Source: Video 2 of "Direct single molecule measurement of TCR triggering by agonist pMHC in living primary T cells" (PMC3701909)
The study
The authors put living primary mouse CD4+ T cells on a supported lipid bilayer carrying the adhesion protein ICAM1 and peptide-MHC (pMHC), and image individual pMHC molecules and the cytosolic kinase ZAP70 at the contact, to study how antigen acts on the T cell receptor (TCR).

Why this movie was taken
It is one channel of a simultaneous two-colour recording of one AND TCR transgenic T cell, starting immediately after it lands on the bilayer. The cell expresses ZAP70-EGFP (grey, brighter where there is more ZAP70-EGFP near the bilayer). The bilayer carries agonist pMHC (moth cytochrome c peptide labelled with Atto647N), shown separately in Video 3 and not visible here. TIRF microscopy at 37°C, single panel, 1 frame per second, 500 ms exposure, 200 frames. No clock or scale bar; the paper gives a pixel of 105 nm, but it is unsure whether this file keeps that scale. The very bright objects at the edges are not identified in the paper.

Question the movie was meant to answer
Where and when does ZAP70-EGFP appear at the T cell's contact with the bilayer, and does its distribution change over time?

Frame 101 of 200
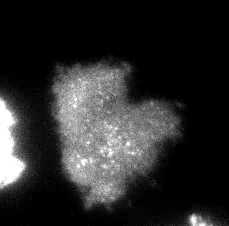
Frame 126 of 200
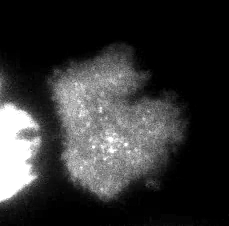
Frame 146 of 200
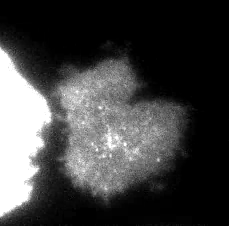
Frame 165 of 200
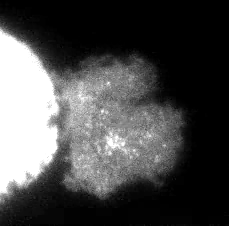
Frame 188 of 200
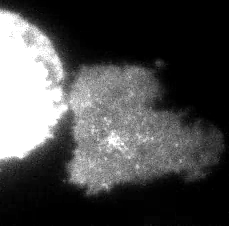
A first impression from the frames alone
The cluster is pinned to the bilayer near the centre of the original footprint, not to the moving cell's centre. The frames show the loose field at about 91-101 s, the knot at 126 s and the cluster to 200 s at nearly the same place on the bilayer. Meanwhile the contact shrinks, the flank facing the neighbour retreats and a new sheet grows on the far side. By eye this place is also close to the middle of the rounded footprint at frame 1. If clustering simply followed flow toward the current contact centre, the target should move as the outline moves. Inference: the convergence point may be set early, by the centrosome or nucleus position or by a substrate-anchored adhesion or ligand patch, and may then persist as a memory of the landing geometry.

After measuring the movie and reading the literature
T-cell signalling cluster stays put as outline moves
In the one T cell filmed, a cluster of the signalling kinase ZAP70 stayed within about 0.3 micrometres of one spot for 70 seconds while the centroid of the cell's contact shifted by up to about 2 micrometres, but whether that spot was fixed at landing or is simply the part of the contact farthest from its edges cannot be settled.

This is one cell, and the test that matters most did not separate the two leading explanations. After 81 s, moving receptor complexes point no better at the cluster than at the part of the contact farthest from any edge (19 of 37 tracks). No other cell could be tested.

What is seen is solid but modest. Engaged receptors and ZAP70 move inward and gather into a compact cluster from about 110-120 s. Its fitted centre then moves about 0.3 um in 70 s, while the contact centroid moves 15-20 px (about 1.5-2 um), mostly after 165 s when a thin sheet extends away from the neighbour. A fixed spot shows stage drift of 1 px or less. The first reader's start at 91 s is too early: then there is only a loose scatter of spots.

The place is not the outline's centroid. Puncta favour the later cluster site over the current centroid in 49 of 61 tracks at 1-80 s, before a cluster exists, and in 27 of 37 at 81-200 s. This survives extending the cut-off early footprint and dropping tracks that end at the cluster, and both channels agree. In the last 50 s alone it is inconclusive (7 of 11).

Is the place set at landing? Only the first 80 s favour a fixed point over the farthest-from-edge point: 21 of 28 tracks at 1-40 s and 23 of 35 at 41-80 s. The footprint is cut by the image edge until frame 82, so that evidence is weak. The mid-movie sink estimate lies about 6 px left of the cluster, towards the geometric target. The landing centre itself is a poor match: its estimates lie 11-35 px away, and its circle estimate lies only 8.6 px from the centroid at 126 s. Memory of landing is therefore not supported.

Mechanism is untested. A substrate patch is unlikely, because spots still move inside the cluster. Centrosome, nucleus and actin are not imaged; in killer T cells the cluster usually appears before the centrosome docks.

The source paper plots these tracks converging on one point and calls it the geometric centre; registration error is below a pixel over most of the field. Flow-driven centralisation is well known. What is left as new is a measured offset and steadiness in 1 cell. Whole outlines in many cells, with actin and centrosome markers, would decide between a fixed sink and simple geometry.

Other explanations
1. Transport runs to the current point farthest from all edges (about 40%). FOR: 6 px from the cluster at 126 s, 9 px at 196 s; after 81 s it predicts puncta direction as well as the cluster site does (19 of 37 favour the cluster). AGAINST: 20-33 px away at frames 1-21 and worse at 1-40 s (21 of 28 favour the cluster); it shifts about 10 px at the end while the cluster does not. The early mask is incomplete, and the late shift is brief.
2. The cluster follows the contact centroid with a lag (about 10%). FOR: the large x separation lasts only about 35 s; late puncta are inconclusive (7 of 11). AGAINST: a y offset of 12-18 px is present from 121 s and persists, and puncta aim off-centroid from the start (49 of 61).
3. Anchored ligand or adhesion patch (about 3%). AGAINST: ligands are on a fluid bilayer; pMHC spots still move inside the cluster.
4. Centrosome or nucleus position: a possible cause of the best reading, not testable here. In CTLs the cSMAC was visible before the centrosome docked in 91% of 32 conjugates; different cell type.
5. Drift, duplicates, or cut footprint creating the offset from the centroid: drift and duplicates excluded; a 20 or 40 px extension of the footprint does not remove the early offset, and frames after 82 are not cut by the lower edge.

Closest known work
Nearest: PMC3701909 (source, opened): the same cell and the same convergence map, described as towards the geometric centre. What is left as new is only the measurement, in this 1 cell, that the point differs from the outline centroid and stays nearly still as the outline changes.
PMC2912367 (passages opened): TCR clusters follow actin flow to the synapse centre and turn as flow remodels; a fixed or moving target is not tested in those passages.
PMC4448150 (passages opened): CTL cSMAC visible before centrosome docking.
PMC3421155 (passages opened): AND T cells on MCC/ICAM1 bilayers form a cSMAC and stay in place; myosin IIA knockdown cells do not.
PMC5775504 (passages opened): TCR clusters confined in synapses, trails in kinapses.
PMC12993941 (passages opened): per abstract, immobilised ICAM1 prevents TCR centralisation.
PMC3275606, PMC5560663, PMC7049817, PMC6608937 (passages opened): forces, arcs, symmetry, dynein; no test of the target. PMC12936205 (opened; search words not found).

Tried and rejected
First segmentation failed and was replaced. The density peak was drawn to the cell edge in several windows and was not used. The least-squares sink was noisy and inconsistent between channels: ZAP70 at x 130+-11 (1-80 s), 95+-10 (121-160 s) and 127+-8 (161-200 s), so it does not by itself support a fixed sink. The maximum-cosine sink agrees with the cluster at 1-60 and 121-200 s, but lies nearly 3 SD (6 px) to its left in x at 61-120 s: 108+-2 versus 114. That is nearer the deepest point (about x 107), which counts for rival 1. Lag by correlation is uninformative with 8 points. Video 1 cannot test the claim. The target was chosen after seeing the cluster; leaving out tracks that end within 20 px of it kept the preference over the centroid, but not over the deepest point after 81 s (13 of 30).

